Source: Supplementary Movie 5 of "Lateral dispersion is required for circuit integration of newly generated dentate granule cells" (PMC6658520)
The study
The authors label newborn granule cells in the adult mouse hippocampus with retrovirus, follow them by live imaging in the neurogenic zone (the subgranular zone), and test what gap junctions between them do.

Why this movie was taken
It is the connexin 43 (CX43, a gap junction channel protein) knockout condition. CX43-floxed adult mice received a retrovirus carrying Cre fused to GFP, so infected newborn cells delete CX43 and fluoresce (bright on grey; single channel, single panel). Cells were imaged at about 5 days after infection in a freely moving mouse, through an implanted lens with a miniature microscope that has one focal plane; cells can leave focus. Methods state that five frames per time point were combined into one projection, every 10 min; the printed clock instead implies about 16 min 40 s between the 86 frames, running from 00:00:00 to 23:36:40 (read as h:min:s). Scale bar 100 µm. A control (GFP only) is not shown here.

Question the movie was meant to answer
How do newborn cells without CX43 behave in the neurogenic zone over about a day, and do their positions change?

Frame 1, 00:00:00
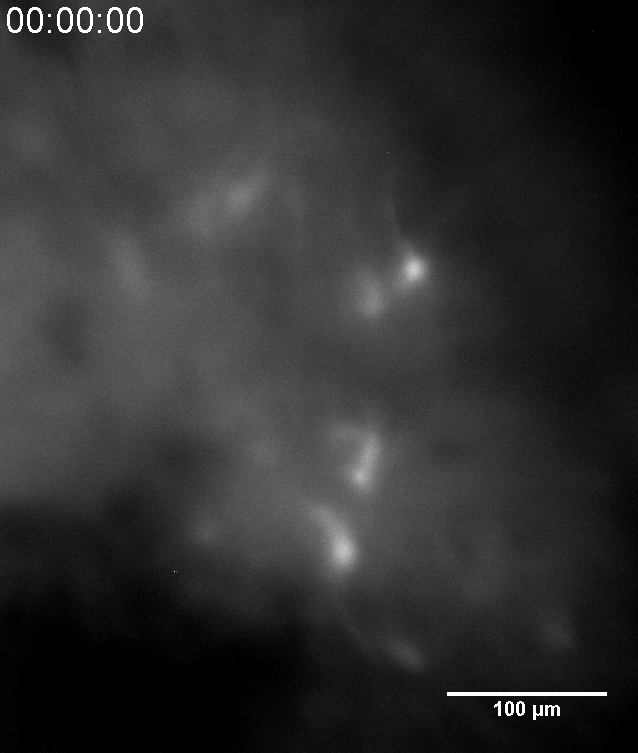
The dentate gyrus keeps adding neurons in adulthood: stem cells in the subgranular zone produce progenitors and neuroblasts, some of which become granule cells wired into the hippocampal circuit. From other work, newborn cells disperse from their birthplace, largely along the zone and near blood vessels, before settling. Connexin 43 could contribute by forming channels that pass ions and small molecules between cells, or by acting as an adhesive contact that a migrating process grips. Here retroviral Cre-GFP, which integrates only in dividing cells, removes the gene from newborn cells while most surrounding tissue keeps it. The test is whether these cells still relocate over a day. GFP marks infected cells; it does not show that all CX43 protein is gone.

At about 5 days, the labelled cells are sparse and already polarised, as expected of immature neurons. One has a compact soma with a thin process and a dimmer neighbour about 30 µm away; two others are elongated, one tapering into a thick, curved process about 45 µm long from soma to tip. So losing CX43 has not prevented process formation, though whether these processes lead migration or are early dendrites cannot be told yet. Fainter cells probably lie outside the focal plane. These somata give the starting positions for judging movement.

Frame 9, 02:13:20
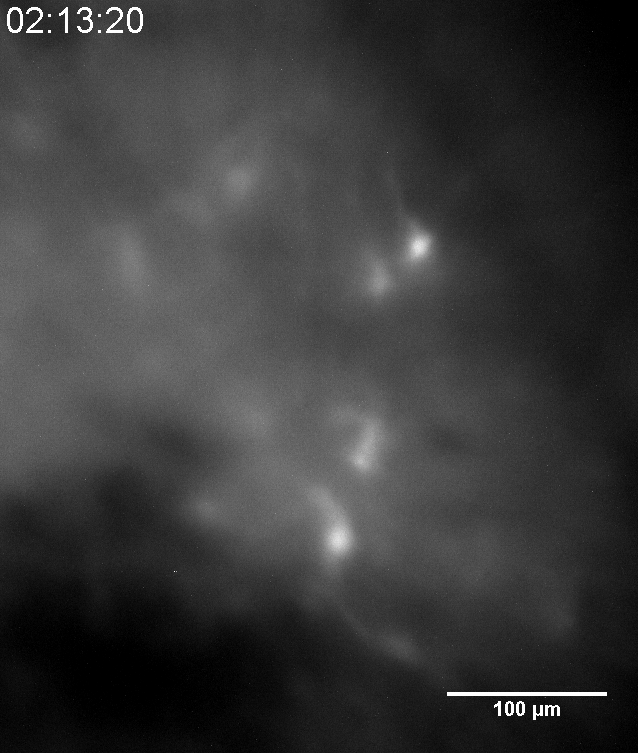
The CX43-deleted cells largely hold their places relative to one another over these two hours, with no convincing migration yet. Their somata all shift the same way by about 5–15 µm, but the surrounding tissue pattern shifts with them, mostly in early and late steps rather than steadily, so the brain probably moved beneath the lens. The compact cell and its dimmer neighbour stay about 33 µm apart. The two elongated cells separate by only about 5 µm, which uneven tissue movement or tilt could explain.

Their shapes are also stable: the thick curved process moves with its soma without clearly lengthening, and the compact cell keeps its thin process. A fine process between the curved cell and a dimmer cell beyond it is easier to follow now, probably through a focus change; whose it is remains unclear. Since migrating neuroblasts often pause, two hours cannot show that CX43 loss blocks movement.

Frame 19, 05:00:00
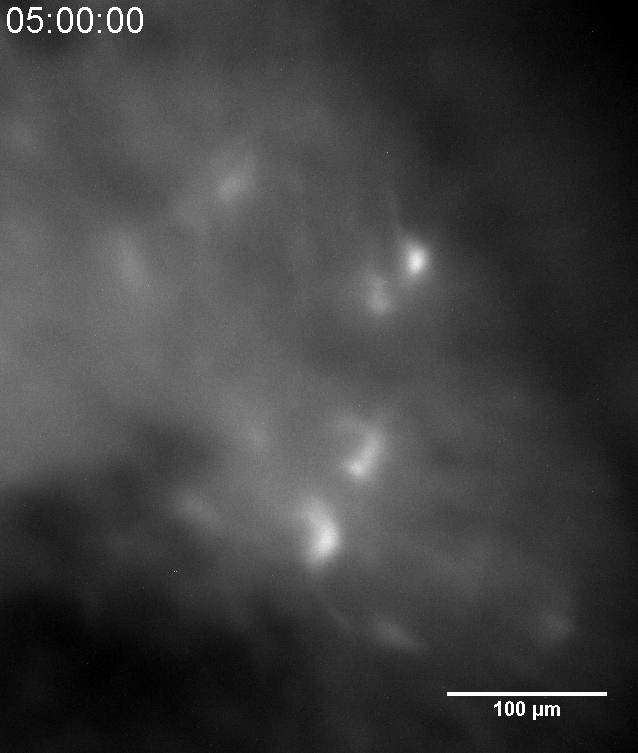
The CX43-deleted cells still stay in the same order along the neurogenic zone, and no soma clearly travels past another by five hours. The compact cell and its dimmer neighbour shift together by about 10 µm, keeping their 33 µm spacing. The curved cell drifts about 8 µm sideways, but the dimmer cell beyond it moves similarly. The pair and these two cells come about 4–5% closer, which fits tissue tilting or deforming better than separate cells migrating.

The curved cell does change: from about 03:36, its compact soma with a paler process becomes a thicker crescent, and its brightest part ends nearer the process tip, although overall length is similar. Migrating neurons elsewhere pull the nucleus and soma into a leading process, so this could be the start of such a step. The cell's outer edge shifts about 7 µm the same way, but dim cells nearby shift as far, so advance cannot be separated from tissue movement. Its total GFP signal also rises by about 40%, so rotation or refocusing could look the same. The compact cell keeps its thin process, so CX43 loss has not visibly collapsed its polarity.

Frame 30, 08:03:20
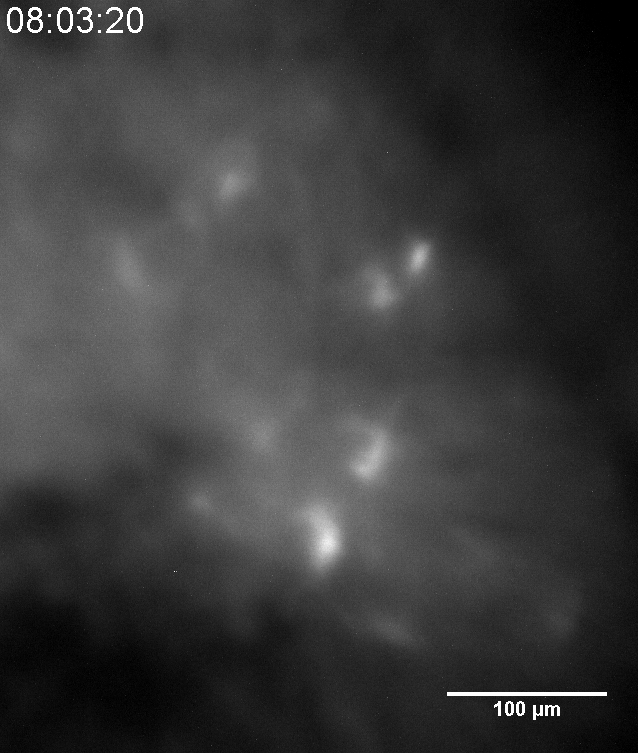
The main change is in the compact CX43-deleted cell, which abruptly loses its visible polarity while the other labelled cells mostly hold position. Its thin process is still clear at 07:13. At 07:30 the soma is broad and angular, the process is hard to follow, and faint specks lie near its former course. One frame later, at 07:46, the soma is already narrower, tilted and dimmer, with no clear process, and by 08:03 it has lost about a third of its GFP signal. The dimmer neighbour keeps its brightness about 32 µm away, so a general loss of focus is less likely, though the cell may have rotated or left the plane. It may be retracting its process to re-polarise; a beading process and shrinking soma could also signal death, common among newborn granule cells.

The curved cell keeps its crescent without advancing, which weakens the idea of a migratory step. Its spacing from the pair widens again by about 2–4%, supporting reversible tissue deformation. The other elongated cell remains forked at the same site, so there is still no convincing migration.

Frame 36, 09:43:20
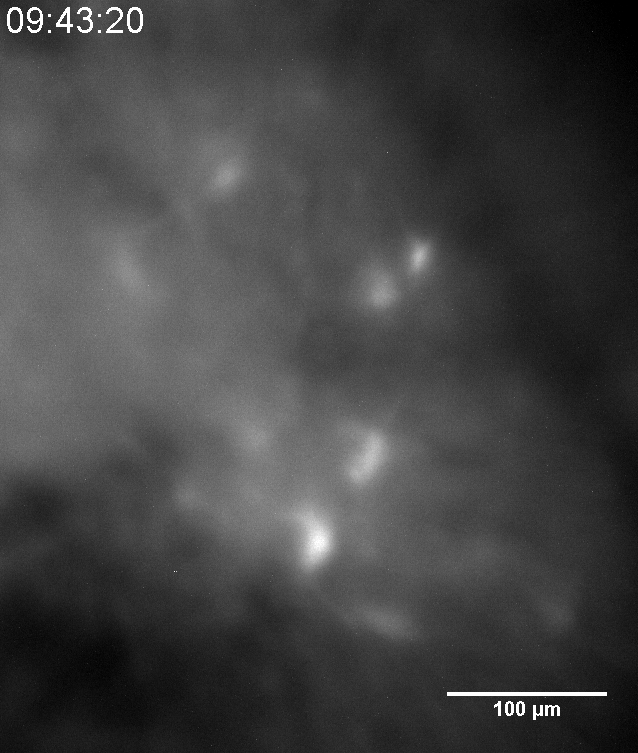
The CX43-deleted cells mostly hold their places, and the compact cell looks less like a dying one. After its abrupt change, its small tilted soma stays at the same site and similar brightness for another 100 minutes, about 32 µm from its neighbour. It neither breaks up nor fades further, which favours process retraction or rotation out of the focal plane over rapid death. No clear process has regrown, so it has not visibly re-polarised for movement.

The curved cell gradually gathers its GFP into a broader soma, with a paler, tapering process pointing toward the dimmer cells. This partly reverses the earlier crescent shape, so rotation or a reversible shape change remains possible. The cell shifts about 6 µm. The small dim cell and the cell below shift the same way by more, which suggests uneven tissue movement, yet the pair and the forked cell barely move, so the curved cell is slowly separating from the forked cell. The forked cell's side arm also becomes fainter, though a small focus change could explain that. Nearly ten hours in, these cells remodel with no large or clearly directed migration.

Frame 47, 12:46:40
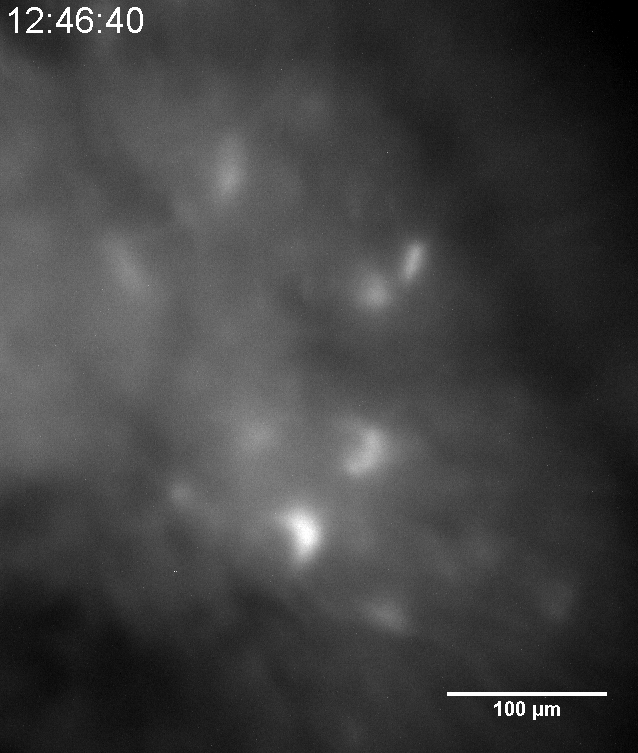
The CX43-deleted cells keep reshaping over these three hours, and the curved cell also shifts modestly. The compact cell gradually draws out into a smooth rod about 25 µm long, still roughly 31 µm from its neighbour. Surviving intact nearly five hours after losing its visible process further weakens the death reading, though it still shows no distinct leading process.

The curved cell's GFP shifts toward its upper arm, remaking a crescent. Its soma moves about 9 µm the way that arm points, and its opposite edge follows by about 7 µm, while the forked cell, the pair and the dim cells nearby move only about 1–5 µm. That could be a small somal advance into the arm, although its lower end still tapers back toward its old place, and rotation with uneven tissue movement could look similar. The forked cell hooks into a C, and its side arm is clear again, so the earlier fading was not lasting retraction.

Two dimmer cells farther along look longer, one growing from an oval to nearly 40 µm. It may be extending a process, but several cells changing together suggests a focus shift contributes. At midway, CX43 loss leaves shape plasticity intact, with at most a short relocation.

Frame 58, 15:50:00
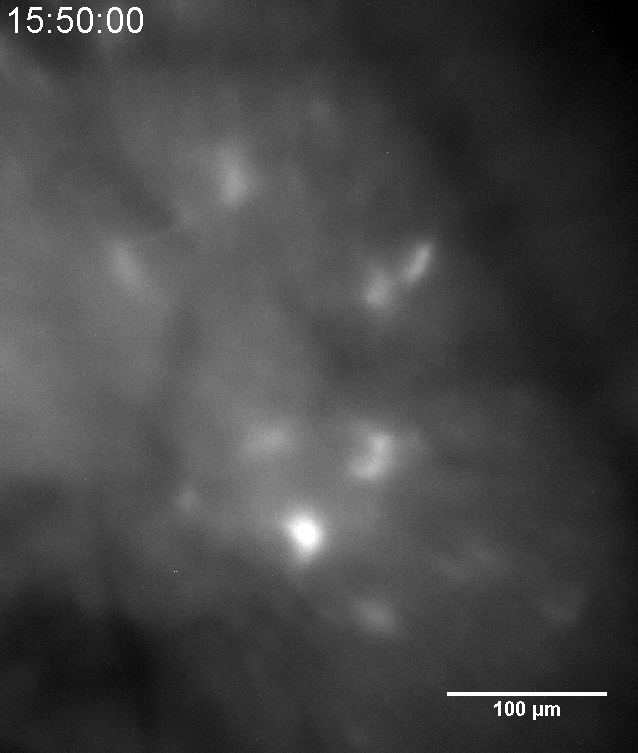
The CX43-deleted cells go on remodelling with little further displacement in these three hours. The curved cell gradually draws its GFP into a compact, rounded soma. Its lower tail shortens from about 14:26 until only a short taper remains, while its brightest part moves only about 2 µm. Probably it has retracted or tilted that process; a migrating neuron would be expected to carry its soma along a leading process, and no such step is seen in this interval. Slow shifts have added up, however: the curved cell now lies about 25 µm from where it began, and its spacing from the forked cell has grown from about 56 to 66 µm, while the pair is within about 10 µm of its start. Its GFP signal has also nearly doubled, through continued expression or better focus.

The compact cell stays a rod, now slightly bent, still about 30 µm from its neighbour. Its continued integrity supports re-shaping over death.

The forked cell, the dim cell beside it and one of the farther cells shift the same way, the first by about 5 µm, so tissue movement explains most of this. A dim cell below shifts about 6 µm the opposite way, but it also shortens, so a changed shape or focus is likelier than travel. The farther cell that had lengthened to nearly 40 µm does not extend further and instead looks broader, which weakens the idea of a growing process.

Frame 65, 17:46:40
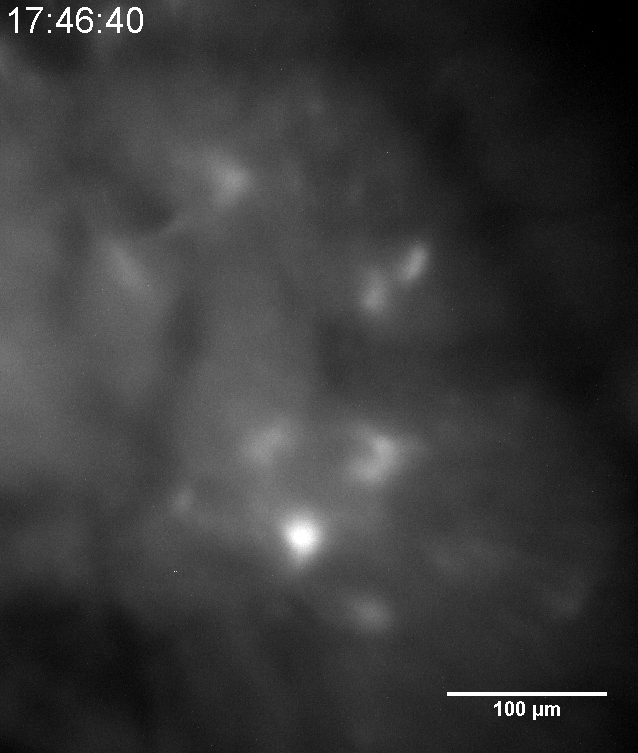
The CX43-deleted cells remain in place through this two-hour stretch, and even their reshaping has slowed. The curved cell keeps a rounded soma with only a short lower taper. It has not regrown the long tail, so the earlier withdrawal or tilt has lasted, and it shows no leading process to pull it forward. It and the pair shift only about 3 µm the same way, little enough for tissue movement to explain. The rod-shaped cell stays intact about 30 µm from its neighbour.

The forked cell changes most: its hook opens and broadens, and its side arm becomes more distinct, while its soma stays put. It may be exploring with short processes without committing to a direction. A farther, upper dim cell turns from oval to wedge-shaped, its broad side facing away from the pair, which could be the cell pushing out toward that side. However, dark bands nearby, probably vessels, also sharpen, so a small focus or tilt change could contribute to both. Nearly eighteen hours in, the bright cells have shifted slowly rather than made a directed run, but without the control this cannot be pinned on CX43 loss.

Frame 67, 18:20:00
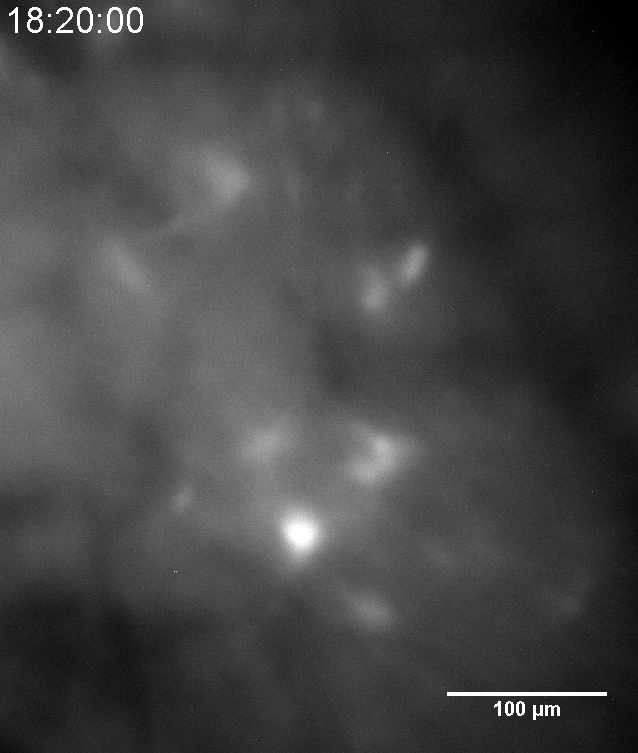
The bright CX43-deleted cells stay where they were over this half hour, but an upper dim cell spreads out. Its body widens by about 7 µm on the side facing away from the pair, without leaving its old site, and a thin process on another side runs clearly toward the dim cell farther out. It may be pushing a broad leading process out of its soma, the first half of the extend-then-pull cycle that other migrating neurons repeat (PMC7490296), though a small depth or tilt change could also widen it.

The dark bands between the upper cells and the curved cell, probably vessels whose blood absorbs light, fade steadily. In awake animals vessels change calibre and blood content within minutes, so this may be blood flow, or the same depth change. The forked cell keeps its open hook and side arm as those bands fade, so its reshaping is somewhat less likely to be only the focus change suggested earlier.

The curved cell moves only about 2 µm and the pair hardly at all, within the small tissue shifts seen before, and neither shows a leading process. The rod-shaped cell remains intact beside its neighbour.

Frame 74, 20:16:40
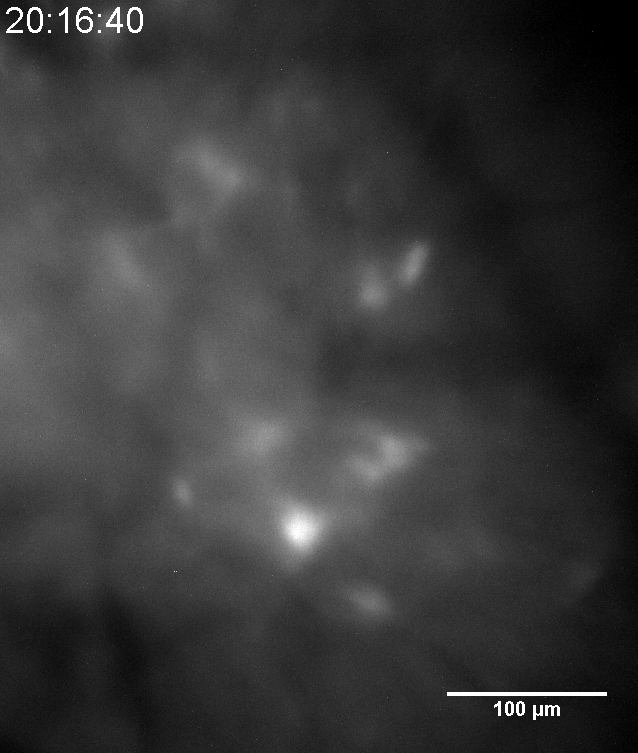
Two dim CX43-deleted cells now begin to shift their bodies, while the bright ones keep their sites. The upper dim cell, which had widened to one side, draws out into an oblique streak away from the pair. Its GFP spreads about 12 µm farther along that line and fades at the old site, while the signal summed along the streak hardly changes and the dim cell farther out stays put. That is what a soma squeezing into a leading process would look like, though a second cell coming into focus could mimic it. Near the far edge, an isolated V-shaped cell moves its brightest part about 20 µm into one of its arms, several times more than the tissue beside it moves. Both cells are dim and change together, so a depth or tilt change may contribute.

The forked cell's side arm gradually lengthens by about 7–10 µm and tapers, and its brightest part shifts about 5 µm the same way, so it may be moving cytoplasm into a favoured process. The curved cell, the small dim cell and the cell below all shift about 3–5 µm toward the pair, which barely moves; local tissue movement explains this better than separate migration. The rod-shaped cell stays intact about 31 µm from its neighbour. The dark bands return within about 17–33 minutes of fading, consistent with changing blood content or focus.

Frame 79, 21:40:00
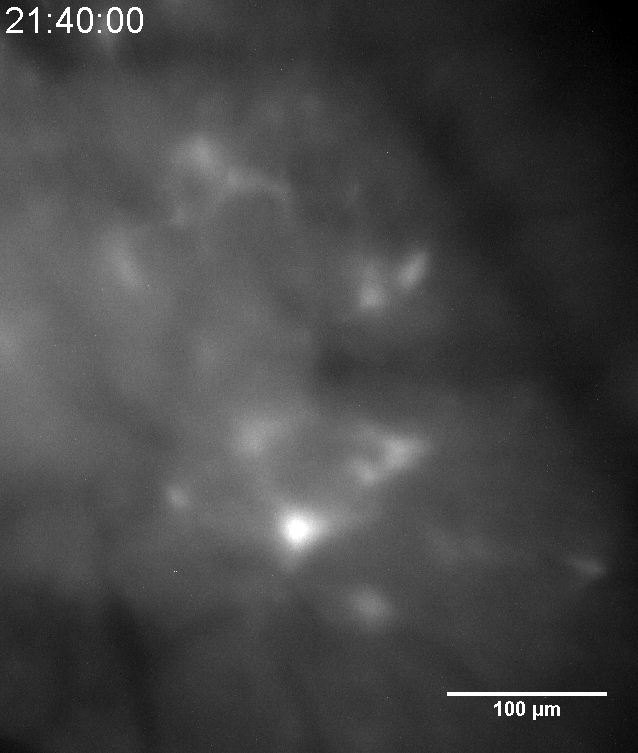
The upper dim CX43-deleted cell appears to relocate in this interval. Between 20:16 and 21:23 its brightest part passes along the earlier streak to a rounder body about 25 µm from the old site, while the signal summed along that line stays roughly constant. A thin, kinked process now runs back through the old site and on for about 50 µm. It lies on the opposite side from the new body and does not follow the process seen at 18:20, so it is probably a trailing process rather than that one returning to view. This is the sequence expected of somal translocation, which would mean that a cell given Cre can still move. A depth change, or two overlapping cells, remains possible, since a dark band to the left of the middle cells strengthens at 20:33–20:50 and then fades.

The isolated far-edge cell completes its shift, a further 5 µm or so, and sharpens into a compact soma with a short taper.

The forked cell's side arm neither lengthens much further nor draws the soma far after it, which weakens the idea of early polarisation, though the arm persists. The curved cell shows a faint taper toward the forked cell, but its soma moves hardly at all. The rod-shaped cell remains intact about 30 µm from its neighbour.

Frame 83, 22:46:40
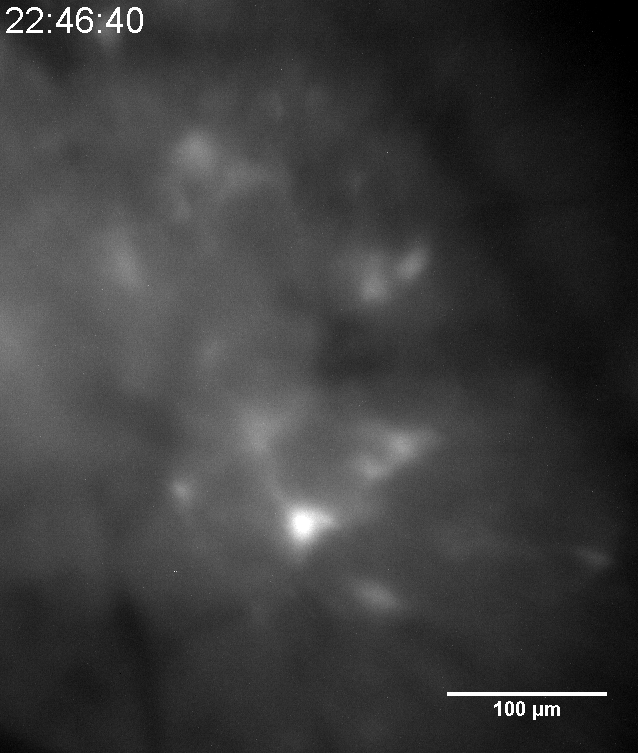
The bright CX43-deleted cells still hold near their sites, while the curved cell's outline becomes more angular and the upper dim cell settles at its new position. From about 22:30 the curved soma draws into a short, bright point toward the forked cell, sharpest at 22:46, where there was only a faint taper before. A different strand, from its upper side toward the dim cell beside the forked cell, becomes easier to follow from about 22:13; it is not the fine process seen in the early hours, which ran to the cell below. The curved cell may be pushing cytoplasm into new processes, which would mean it can still polarise after Cre.

The upper dim cell's body moves about 5 µm farther from its old site and rounds up, while its kinked process pales. That fits a trailing process thinning behind a translocated soma, but the cell below turns from an oval into a streak, so a depth or tilt change probably contributes.

The curved cell shifts about 5 µm, much of it in the last step, but the forked cell, the small dim cell, the pair and the isolated far cell shift roughly the same way by 3–7 µm. That is mainly tissue movement, with no sign of the curved soma following its process. The rod-shaped cell stays intact about 30 µm from its neighbour.

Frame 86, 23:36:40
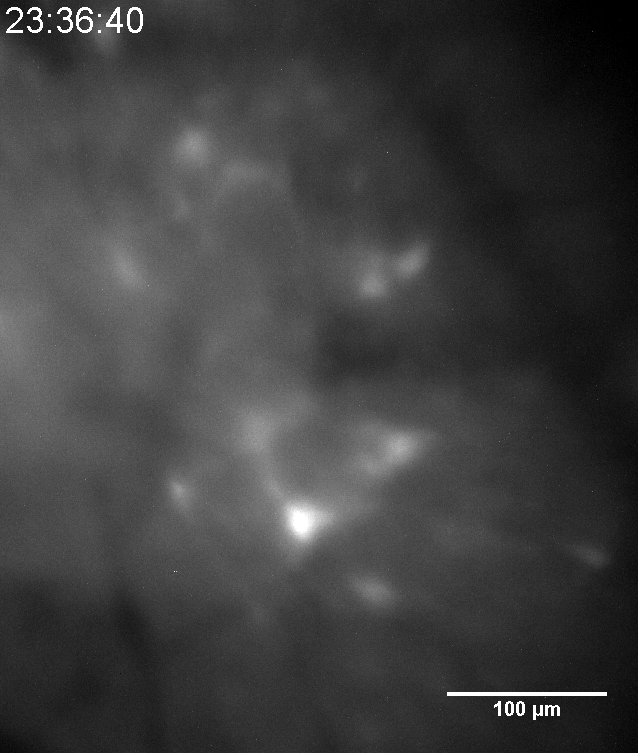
The bright CX43-deleted cells finish the day still reshaping, and the upper dim cell ends at a new place. Its body is now compact and round, about 35 µm from the site it held until 18:20, with a pale arched process left behind. The curved cell's short point toward the forked cell softens after 23:03 into a paler, broader taper, so last interval's push did not become a sustained leading process. Meanwhile the strand between its soma and the dim cell beside the forked cell looks thicker and nearly continuous. The two cells are probably linked by a process from one of them, though its owner is unclear and depth change may contribute. The early strand to the cell below is no longer evident. The forked cell's two lobes partly merge, and the rod-shaped cell stays intact beside its neighbour.

Over nearly 24 hours, then, the pair stays nearly in place, the curved cell drifts about 30 µm with some of that shared by its neighbours, and two dim cells appear to shift their bodies by about 25–35 µm late on. Migration is therefore not abolished in every labelled cell. Reduced movement would fit CX43 helping cells grip or couple to their surroundings, but few cells, one focal plane and no control here mean the movie alone cannot show that CX43 loss caused it.

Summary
Newborn granule cells extend processes, and some pull their somata along them to disperse before wiring in. In the embryonic cortex, connexin 43 favours migration along radial glia through cell contact without needing channel activity (PMC6974553). Here, GFP marks newborn cells given Cre to delete it.

The cells began polarised (00:00). After 07:30 the compact cell lost its visible process and about a third of its GFP signal, but survived as a rod about 30 µm from its neighbour. The curved cell formed a crescent (08:03), rounded up with nearly doubled GFP (by 15:50), then grew angular, with a strand to the dim cell beside the forked cell (23:36). The forked cell remade its arms throughout. From 18:20 an upper dim cell drew out into a streak and gathered again about 35 µm away; a far-edge cell shifted about 25 µm into one of its arms.

Slow shifts also added up. The compact cell ended within about 5 µm of its start and its neighbour within about 11 µm, but the lower cells ended roughly 20–45 µm from theirs. The curved cell moved about 30 µm, as far as the small dim cell beside it, while the forked cell drifted the other way, so their spacing grew from about 56 to 74 µm.

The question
The movie answers this partly. CX43-deleted cells keep reshaping, and the brighter ones make no clear directed run over the day: 00:00, 08:03, 15:50, 20:16 and 23:36 show the pair nearly in place. The curved cell's slow displacement could be modest somal movement, rotation or tissue deformation. Two dim cells do appear to relocate late (18:20–23:36), so positions are not fixed. In the paper's movie of ordinary dispersion (Supplementary Movie 1), a bipolar cell moves about 94 µm in under ten hours while a neighbour moves about 3 µm, farther and faster than any cell followed here. Reduced migration is compatible with that contrast, but it compares few cells in different fields, so these frames cannot show by themselves that CX43 loss reduced it.

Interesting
1. An upper dim cell's GFP passes from one body (18:20) through a streak (20:16) to a round body about 35 µm away, leaving an arched process (23:36), while its summed signal stays roughly constant. This looks like somal translocation despite Cre, perhaps in a cell with remaining CX43 protein; another cell coming into focus is the alternative. My confidence is moderate. Two-photon stacks with a nuclear marker, then CX43 staining, would decide.

2. The compact cell loses its visible process just after 07:30 yet persists for 16 hours. CX43 may help stabilise processes, or the cell rotated. I am fairly sure it persisted, but unsure of retraction. Volumetric imaging with a caspase reporter, in control and knockout cells, would test both.

3. The curved cell changes from one main process to an angular soma with a strand toward the dim cell beside the forked cell (23:36), while an early strand to the cell below is lost from view. This could be early dendrite formation or a contact between newborn cells. The shape change is clear, but the strand's owner is not. Multicolour sparse labelling, then doublecortin and CX43 staining of the same cells, could identify it.

